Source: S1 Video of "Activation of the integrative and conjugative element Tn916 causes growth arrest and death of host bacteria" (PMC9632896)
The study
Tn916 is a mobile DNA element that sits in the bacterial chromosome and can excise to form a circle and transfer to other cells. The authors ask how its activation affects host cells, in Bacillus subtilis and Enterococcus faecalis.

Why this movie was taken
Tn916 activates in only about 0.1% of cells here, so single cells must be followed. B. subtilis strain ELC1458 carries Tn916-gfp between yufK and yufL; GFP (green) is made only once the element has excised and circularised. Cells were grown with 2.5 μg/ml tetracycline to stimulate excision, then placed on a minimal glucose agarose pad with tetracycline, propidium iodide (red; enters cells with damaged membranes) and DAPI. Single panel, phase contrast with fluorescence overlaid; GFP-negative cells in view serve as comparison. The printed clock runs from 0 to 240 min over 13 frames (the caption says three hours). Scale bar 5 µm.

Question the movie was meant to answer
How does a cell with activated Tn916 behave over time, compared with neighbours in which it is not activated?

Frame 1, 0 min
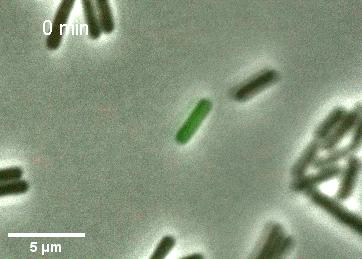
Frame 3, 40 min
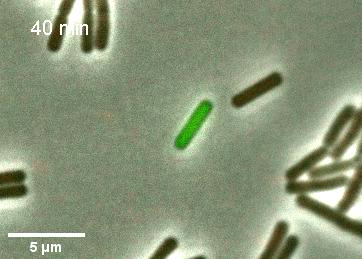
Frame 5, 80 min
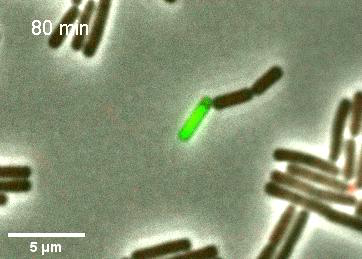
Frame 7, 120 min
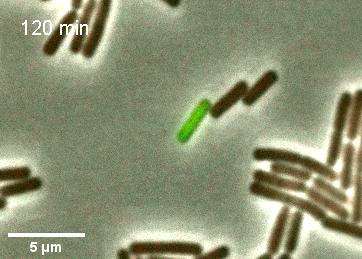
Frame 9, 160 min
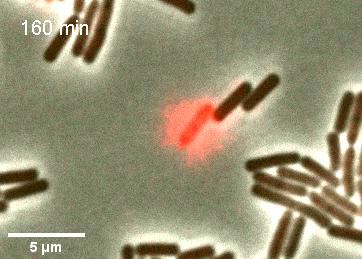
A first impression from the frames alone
Abrupt GFP surge coincides with growth arrest, well after excision. Seen: GFP is already present at 0 min, is roughly level from 20 to 40 min, then jumps by 60 min in the same interval in which the cell stops growing and shortens. Focus looks similar at 40 and 60 min, so refocusing is a poor explanation, and a shrinkage of about a tenth cannot concentrate GFP enough. Established: stable GFP accumulates when growth no longer dilutes it. Inference: the jump looks too steep for lost dilution alone, because growth was already slow; it may mark a second step such as higher expression or copy number of the circular element. The display is near saturation, so its true size is unknown.

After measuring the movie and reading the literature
GFP jump follows a whole-field pause, not surge
One activated cell does get about one and a half times brighter between 40 and 60 min, but the level stretch that makes this look sudden was shared by ordinary cells across the field, and a cell in a second movie brightened just as fast while still growing.

What cannot be answered comes first. Whether GFP synthesis speeds up when an activated cell stops growing needs unsaturated GFP through the stop. S1 is partly saturated then, and the S2 cell whose stop is visible is almost wholly saturated, side bands included. There is no copy-number marker and no raw timestamp.

The brightening itself is real in the one activated S1 cell. Core GFP is 129 at 20 and 40 min and 215 at 60 min, while the cell shortens from 55 to 49.5 px. The summed glow rises at least 1.42 fold and the side bands 1.5-1.65 fold, with unchanged green in other cells and sharp phase edges in both frames. Because total glow rises, shrinkage or lost dilution alone is not enough: GFP is still being made.

The evidence offered for a second step was that GFP and growth had been slow in this cell just before. That premise fails. The one non-activated neighbour fully in view lengthens 2% from 20 to 40 min, then 14% by 60 min. In 6 of 6 non-activated patches the cells change less from 20 to 40 min than from 40 to 60 min, one of them marginally. Either the two frames were taken close together despite the printed clock, or the field paused briefly; I cannot tell which. Overlap is just as high in some patches later on, so overlap alone does not prove a timing error.

S2 shows no such pause. Its measurable growing cell gains summed GFP at about 40k per 20 min (11k, 47k, 85k, 131k) while lengthening from 33.5 to 58 px, unsaturated up to 60 min. A 1.5-fold gain in 20 min therefore occurs without arrest, in 1 of 1 cell where this can be tested. A second S2 cell rises at constant length, but saturates. In S3, 4 of 4 E. faecalis cells climb without a plateau and jump, though their growth was not measured.

Against my reading: S1 core signal is exactly flat at 20-40 min, and the constant-rate estimate rests on a 1 px change in the neighbour.

Fig 6B of the paper shows another cell going from dim to bright; Fig 8 and Table 1 count divisions and death only. The nearest copy-number result, in ICEclc, used operator arrays.

Verdict: a real rise in one cell whose abruptness is best explained by a field-wide pause or uneven sampling. The mechanism is untested.

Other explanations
1. Second step at arrest (higher expression or copy number). For: core flat, then x1.67 within one interval containing the growth stop. Against: the flat stretch is shared by non-activated cells; S2 B gains x1.54 in 20 min while growing. Not excluded, because arrest intervals are saturated. About 7%.
2. Loss of dilution alone. For: arrest and shrinkage coincide. Against: summed glow rises at least x1.42, so synthesis must continue. About 4% as sole cause.
3. Exposure, contrast or refocus at 60 min. Against: dark-cell green 56 vs 54, background 139 vs 138, sharp phase edges. Frames 1-2 do differ in focus. About 3%.
4. Delayed GFP maturation. It smooths rather than steps (established knowledge); untested here. About 4%, mostly as a contributor.

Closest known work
Nearest opened: PMC9632896 (source), same strain and reporter; Fig 6B already shows an activated cell going from dim to bright. Left over: only my rough intensity measurements, no new biology.
PMC6561031 (opened, passages): ICEclc copies rise transiently in activated P. putida cells, counted with LacI-CFP foci; same idea as the proposed copy-number step, different element, direct marker that this movie lacks.
PMC9286271 (opened, passages): noisy single-cell reporter increases over time in ICEclc-activated cells; different element and chromosomal reporters.
Abstract openings only: PMC6812849 (ICEclc division arrest), PMC11658703 (Tn916 terminator, replication genes and fitness).

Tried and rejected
Phase-mask segmentation merged the activated cell with its neighbour from 80 min; replaced by axis profiles. Automatic S2 segmentation fragmented cells; replaced by hand-seeded profiles. S2 cell D at 0 min (85.5 px) includes an adjoining green cell and is not used; D then stays at 57.5, 58, 57 px while its core goes 126, 206 (80% saturated), 203 (99% saturated), so it shows a rise without growth but not its full size. S2 cell B side bands were tried to escape saturation at 80 min and are themselves 33-86% saturated out to 8 px. Neighbour lengths after 140 min are unreliable. GFP loss before visible PI (S1 100-140 min; S2 D and B drop about 40% in one interval) is a separate lead, not pursued. My first draft said B shows no acceleration at arrest; that is withdrawn as untestable.

